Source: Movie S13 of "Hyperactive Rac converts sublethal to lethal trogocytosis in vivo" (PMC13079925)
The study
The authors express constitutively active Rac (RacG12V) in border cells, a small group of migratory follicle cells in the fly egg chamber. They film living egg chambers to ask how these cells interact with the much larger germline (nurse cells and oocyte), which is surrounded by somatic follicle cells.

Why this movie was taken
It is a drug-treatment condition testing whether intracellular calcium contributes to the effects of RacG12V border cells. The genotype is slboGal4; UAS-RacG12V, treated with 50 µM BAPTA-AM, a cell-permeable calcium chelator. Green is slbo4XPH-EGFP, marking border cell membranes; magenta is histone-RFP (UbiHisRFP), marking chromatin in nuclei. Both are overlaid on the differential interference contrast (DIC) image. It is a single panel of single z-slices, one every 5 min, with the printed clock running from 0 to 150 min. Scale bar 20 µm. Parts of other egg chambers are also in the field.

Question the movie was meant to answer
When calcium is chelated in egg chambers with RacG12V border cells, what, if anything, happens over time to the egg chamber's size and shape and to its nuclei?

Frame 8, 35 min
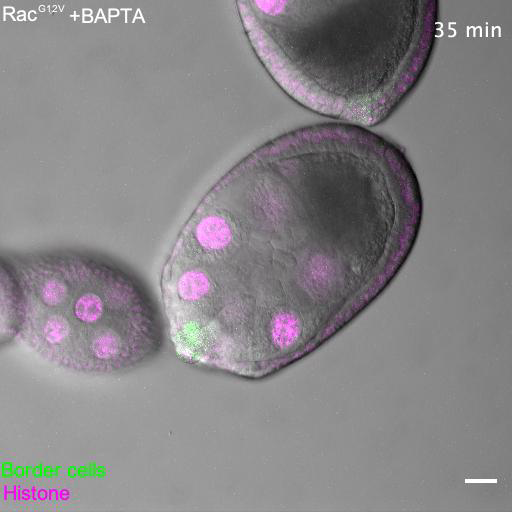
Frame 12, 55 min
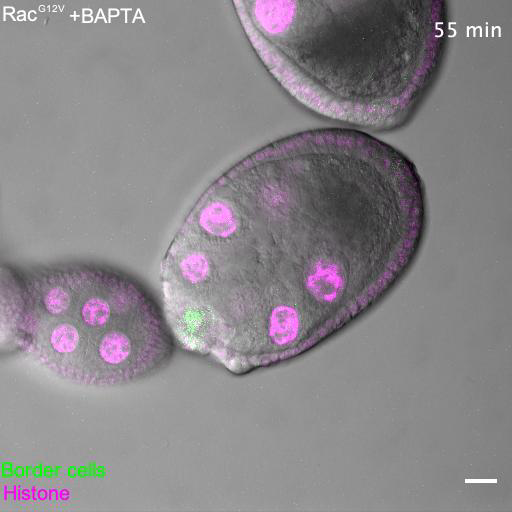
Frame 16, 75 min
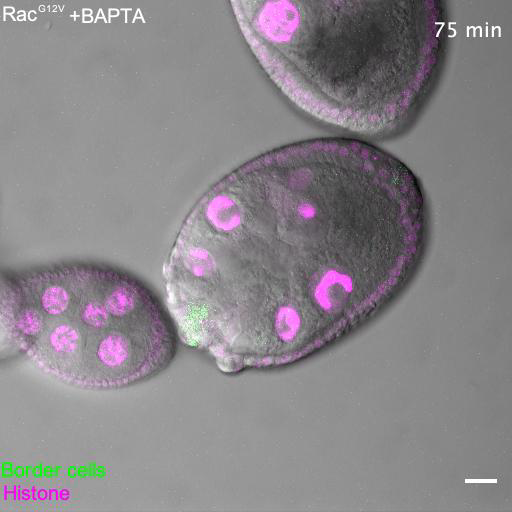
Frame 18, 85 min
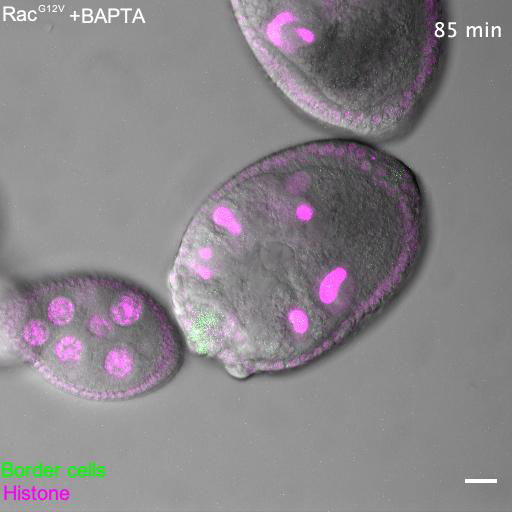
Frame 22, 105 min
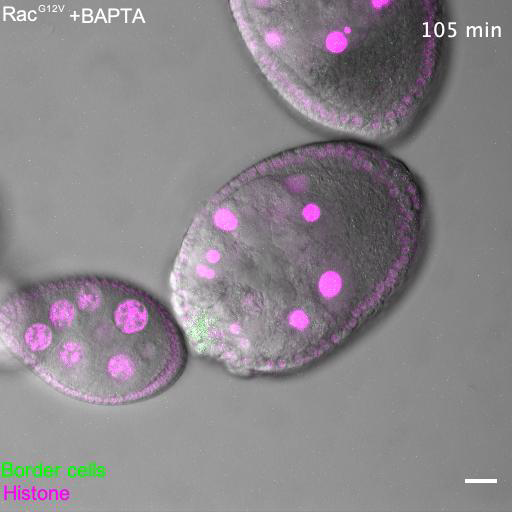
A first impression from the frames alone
Two separate chambers deteriorate on nearly the same schedule while the younger one is spared. The ooplasm turns mottled in both older chambers at about 30 to 55 min, and their visible nurse cell nuclei become dense bodies at about 75 to 100 min. The younger chamber keeps dispersed chromatin throughout. The chambers have no shared cytoplasm, and their border cells would have begun expressing Rac at different times, so matching timing suggests a shared trigger such as drug entry or culture conditions. Stage would then set vulnerability. Stage-dependent slbo-driven Rac alone predicts which chambers respond but not why they respond together. Only part of the older chamber is visible, so the match is approximate.

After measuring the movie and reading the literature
Two neighbouring dying egg chambers, roughly in step
In one film, two of two larger fly egg chambers lost their germline about half an hour apart while the one younger neighbour stayed intact; the film cannot tell a shared trigger from two independent deaths at a stage already known to be vulnerable.

The test that would settle this finding could not be run: the paper has no LacZ+BAPTA or vehicle control that I found, and none of the five other movies opened has two scorable vulnerable chambers in one field. What follows rests on one pair of chambers.

The nuclear observation is real. Both larger chambers (2 of 2) condense their visible nurse cell chromatin and the younger chamber (1 of 1) does not. Dense chromatin appears in the central chamber at about 55 min, and in the upper one is absent at 80 min and clear at 95. The upper nucleus is round at 75 min and breaking up at 80, so it starts 25-30 min after the first central nucleus. By half-maximal area it falls at 85 min, inside the central chamber's range of about 70 to 115 min, though some tracks are disturbed by focus.

The ooplasm observation is weaker. Posterior mottling is visible, at about 30-40 min centrally and 45-60 min above, but texture gives no clear onset and brightening also occurs in LacZ. A field-wide focus shift at 10-50 min may make DIC changes look simultaneous. Nor is the upper chamber clearly older.

I favour stage-dependent Rac killing in two similar-stage chambers (about 0.65). A younger neighbour looks intact beside a dying chamber without drug in 2 of 2 movies (S11, S15), LacZ chambers live in culture, and BAPTA accompanies less death, 46% against 79%. BAPTA was loaded 45 min before imaging, so entry during the film is not an obvious clock. Under a uniform model, 21-24% of independent pairs fall within 30 min over 4-4.5 h, and 36% within the clip.

Some evidence goes the other way. Here ooplasm mottling precedes condensation, whereas in drug-free S11 clumping follows it, so the BAPTA course may differ from Rac alone (n=1 each). A shared drug or culture stress (about 0.2) is not excluded.

The paper shows this chamber and the intact younger one in Fig. 4I, crops away nearly all of the upper chamber, scores death at stage 9 and scores synchrony only within a chamber (Fig. 3F). What is new is one pair's timing; its cause is untested. The modest lesson is that neighbouring chambers in one dish may not be independent samples.

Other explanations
1. Shared acute trigger (BAPTA, Pluronic, hypoxia, phototoxicity) with stage setting vulnerability: about 0.2. For: close timing; no LacZ+drug control; ooplasm-before-chromatin order differs from S11 (n=1 each). Against: only 46% of 13 BAPTA chambers condensed (so about 7 of 13 did not, my arithmetic), drug lowered death, and the lag is 25-30 min. Untested.
2. Contact or diffusible spread between chambers: about 0.05. For: they touch from about 35-40 min and the upper one is later. Against: the younger chamber also touches and is intact; no shared cytoplasm. Untested.
3. Focus shift as a contributor to ooplasm co-timing only: about 0.4 (not exclusive of the others); near 0 for chromatin.
4. Posterior Rac: the paper reports slboGal4 in posterior follicle cells at mid stage 9 and follicle death near them; green is visible posteriorly in both chambers. Compatible with the leading explanation; not tested here.
Remaining 0.1: unresolved or mixed.

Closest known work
PMC13079925 (source) is the nearest paper and the only one opened, in passages and figures. Same: RacG12V stage-9 germline death, with and without BAPTA, younger chamber intact in Fig. 4I, within-chamber synchrony. What is left as new: only the timing of a second chamber in the same field, one pair.
Seen in search results only, not opened: PMC5712531 and PMC8228772 (reviews of ovarian cell clearance and non-autonomous nurse cell death); PMC10491774 (intracellular BAPTA alone induces apoptosis in some cancer cells), a lead for drug toxicity; PMC11708215 (long-term culture is challenging). Seven title/abstract searches gave no paper on synchronous death of separate egg chambers; this is a limited search.

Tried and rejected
- Ooplasm texture in core and rim boxes: no clean onset; not used. It also did not mark S11's visible clumping cleanly (core relative texture only 7.4 to 11.7 late, after starting at 30.6), so its failure is not evidence of absence.
- Ooplasm brightness: also rises in LacZ.
- S12 right-hand fragment as a dead neighbour that would break synchrony: shrunken-looking but cannot be staged, and Q-VD treated; not counted. Another chamber enters S12 only by the last frame checked.
- S4: one full chamber, plus an unscored edge fragment.
- Illumination or repeated frames: background 143-147, every frame differs from the last.

